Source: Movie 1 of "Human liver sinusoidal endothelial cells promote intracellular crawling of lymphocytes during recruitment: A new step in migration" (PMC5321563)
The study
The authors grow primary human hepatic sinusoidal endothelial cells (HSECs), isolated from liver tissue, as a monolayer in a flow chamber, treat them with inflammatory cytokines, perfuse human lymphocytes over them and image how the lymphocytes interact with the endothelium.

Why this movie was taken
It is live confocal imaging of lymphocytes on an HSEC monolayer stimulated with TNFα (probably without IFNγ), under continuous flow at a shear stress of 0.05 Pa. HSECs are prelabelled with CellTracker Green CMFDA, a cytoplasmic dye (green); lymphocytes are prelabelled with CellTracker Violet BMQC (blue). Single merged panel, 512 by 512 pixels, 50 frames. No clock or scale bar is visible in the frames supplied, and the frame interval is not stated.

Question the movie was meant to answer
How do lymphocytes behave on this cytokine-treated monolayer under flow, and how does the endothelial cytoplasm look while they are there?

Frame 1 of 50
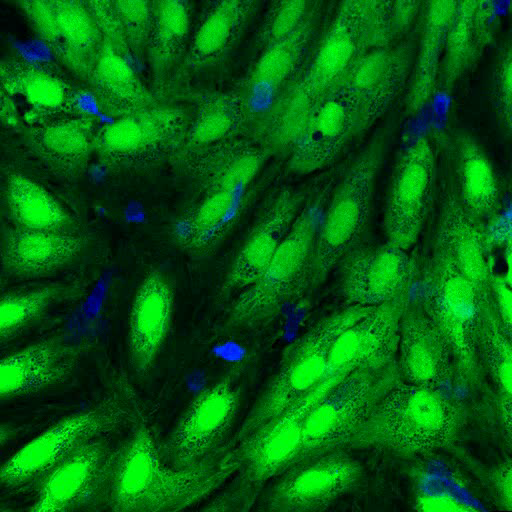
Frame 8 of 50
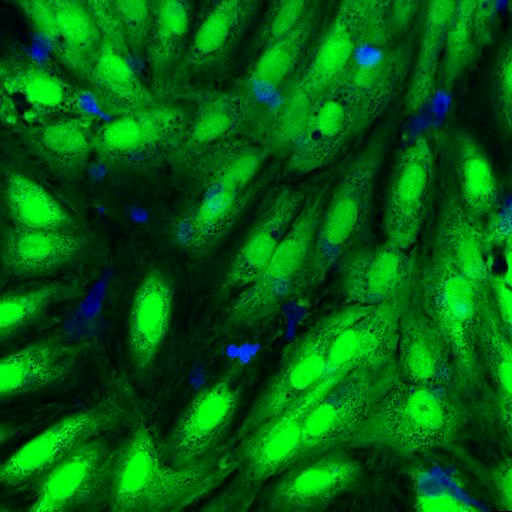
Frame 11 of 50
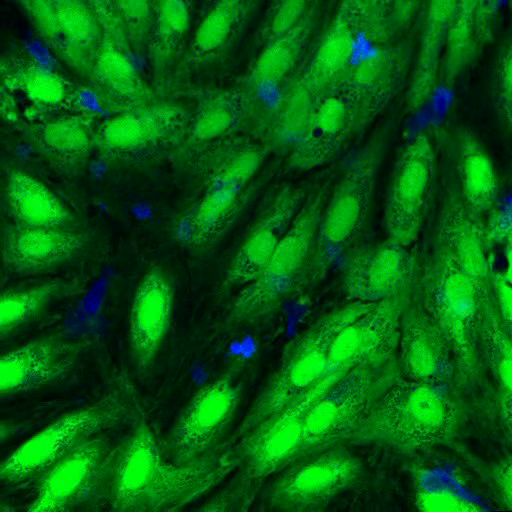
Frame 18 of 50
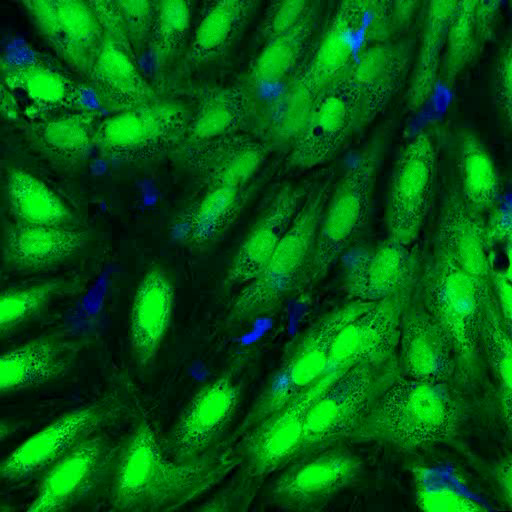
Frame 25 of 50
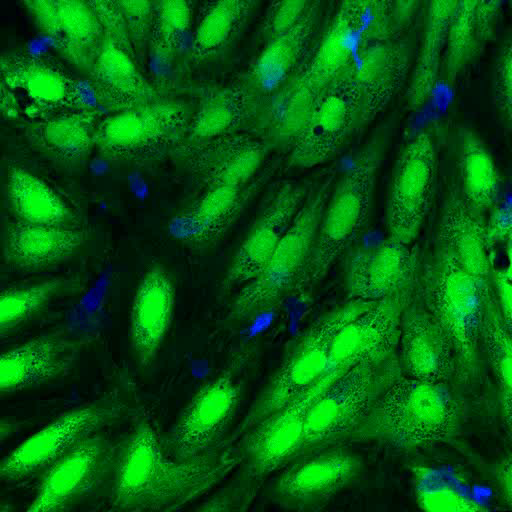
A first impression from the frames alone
A static, mottled violet patch stays embedded in HSEC cytoplasm for the whole movie. Seen: a lymphocyte-sized, finely mottled Violet patch keeps almost the same place and outline from frame 1 to 50, interleaved with dye-free vacuoles, while nearby lymphocytes change shape or travel. The notes do not account for it. Inference: it may be a lymphocyte flattened beneath or enclosed by the HSEC, lymphocyte material taken up by the HSEC, or HSEC autofluorescence (lipofuscin or retinoid-like lipid). Known: sinusoidal endothelium is strongly endocytic, so uptake is reasonable.

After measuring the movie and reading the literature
A faint violet patch that never moves
One faint, lymphocyte-sized violet patch stays beside one liver endothelial cell nucleus for all 50 frames; the signal is real, but the test that would say whether it is a stalled lymphocyte or fluorescent material in the endothelial cell was not filmed.

The deciding tests are missing: there is no z-stack of this patch and no violet image of HSECs that never met lymphocytes. What follows fixes what is seen and ranks what is inferred.

Seen: one patch, in one movie. Movie 1 and the green-only Movie 2 are the same sequence, so subtracting them removes the codec offset. After drift correction a 332-pixel violet area lies beside one HSEC nucleus, about nine robust SD above pixels of matched green level and texture. Its centroid shifts by less than one pixel from first to last frames, and its shape correlation stays at or above 0.87. The 'fainter patch' is a separate compact object that brightens 1.7-fold.

Stasis is not special. Nine of 25 violet objects, the patch included, keep their shape throughout, and two do so better. Nor is the patch wholly alone: of 20 vacuole-rich HSEC nuclei, three have a weak static violet object nearby, namely the patch, its neighbour and a less stable crescent.

Inferred: a stalled lymphocyte, flattened and mostly out of the slice, is slightly favoured, about 45%. In Movie 3 a faint mottled patch beside a vacuolated HSEC nucleus spreads as the field blurs and refocuses into a compact bright cell. Mottling over vacuoles is therefore not evidence of uptake. But that cell moved about 28 pixels and ours did not, so Movie 3 supports the appearance and not the stasis. The paper's caption already places lymphocytes below and above this monolayer, and T cells under endothelium flatten and slow.

Material belonging to the HSEC is close behind: autofluorescence about 30%, uptake about 15%. The outline follows nucleus and cell edge, and blue tends to be stronger where green is weaker, a borderline, compression-limited result. Six of 161 vacuoles hold clear violet excess, but the median vacuole is below its surroundings, and 17 of 20 vacuole-rich cells lack any such object. No uptake event is seen, and the patch is present at frame 1.

A whole intracellular lymphocyte as this paper draws it is unlikely. Those cells cut holes in green, whereas here the green ratio, 0.87, is within the null. Fading does not separate the readings, because bright static cells and HSEC background both fade.

Figures 1-6 and Supplementary Figures 3-5 do not show or mention the patch. The leading reading is ordinary and covered in kind by the source caption, so interest is low. A z-stack, or unperfused HSECs imaged in violet, would settle it.

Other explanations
1. Autofluorescent material in the HSEC, about 30%. For: rigid outline against nucleus and cell edge; no clear green exclusion; a second weak static crescent beside a vacuole-rich nucleus at (297,375); violet spots inside a few dark vacuoles: 6 of 161 exceed +6, best (390,411) at +23.6; (136,317) is +5.7. Against: 13 of 161 vacuoles are below -6 and the median is -3.5; in Movie 3, 1 of 78 exceeds +6; the two vacuoles segmented inside the patch gave -5.4 and +4.8; 17 of 20 vacuole-rich HSECs show no such object.
2. Lymphocyte dye or material taken up by the HSEC, about 15%. For: same geometry. Against: present from frame 1, 0 entry events seen, no rise in intensity; fixed lymphocytes were not internalised in the paper (Fig. 3, TNFα+IFNγ).
3. Whole intracellular lymphocyte in the paper's sense, about 4%. Such cells cut holes in green (Figs 3, 4, 5E); here the ratio is 0.87, within the null.
4. Codec artefact, about 2%. Against: 9 SD above matched pixels after subtraction of the green-only movie. It may contribute to the fine mottle.
5. Other, about 4%.

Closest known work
Nearest: PMC5321563 (source, opened): same system; lymphocytes above, below and inside HSECs. Not described: a faint patch that stays fixed for a whole recording.
PMC5810271 (passages opened): T cells under endothelium are flatter, larger in area and slower; theirs still crawl.
PMC8167051 (passages opened): neutrophils under HUVECs, limited net displacement; different leukocyte, and shapes keep changing.
PMC13163024 (passages opened): SK-HEP1 cells take up damaged red cells; different cargo, uptake seen as an event.
PMC4155837 (passages opened): same group's HSEC flow assay; nothing on autofluorescence found.
Not opened, abstract only: PMC11999924 (liver tissue autofluorescence), PMC7057271 (hepatocytes engulf CD4 T cells).
Left as new: only that one such patch is static; no mechanism.

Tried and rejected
- Codec origin of the whole patch: rejected.
- 'Only one vacuole-rich HSEC has such a patch' (my earlier wording): corrected by counting, 3 of 20 including the patch and its neighbour.
- Vacuole filling as a general property: rejected, 6 of 161 vacuoles exceed +6.
- Fading as proof of origin: not diagnostic; bright static cells fade alike, 0.83 and 0.81 against 0.87.
- Green dimming as proof of displaced cytoplasm: 0.87 is within the null. The same type of measure finds exclusion in Movie 3, where 45% of 266 object-frames are below 0.7.
- Vacuole-scale anticorrelation as proof of HSEC origin: borderline; the Movie 3 cell over vacuoles also gives low values, -0.03 to -0.05.
- First run locked onto the neighbour; corrected in a check.
- Searches 19 and 34 found no paper on violet autofluorescence of cultured human HSECs.

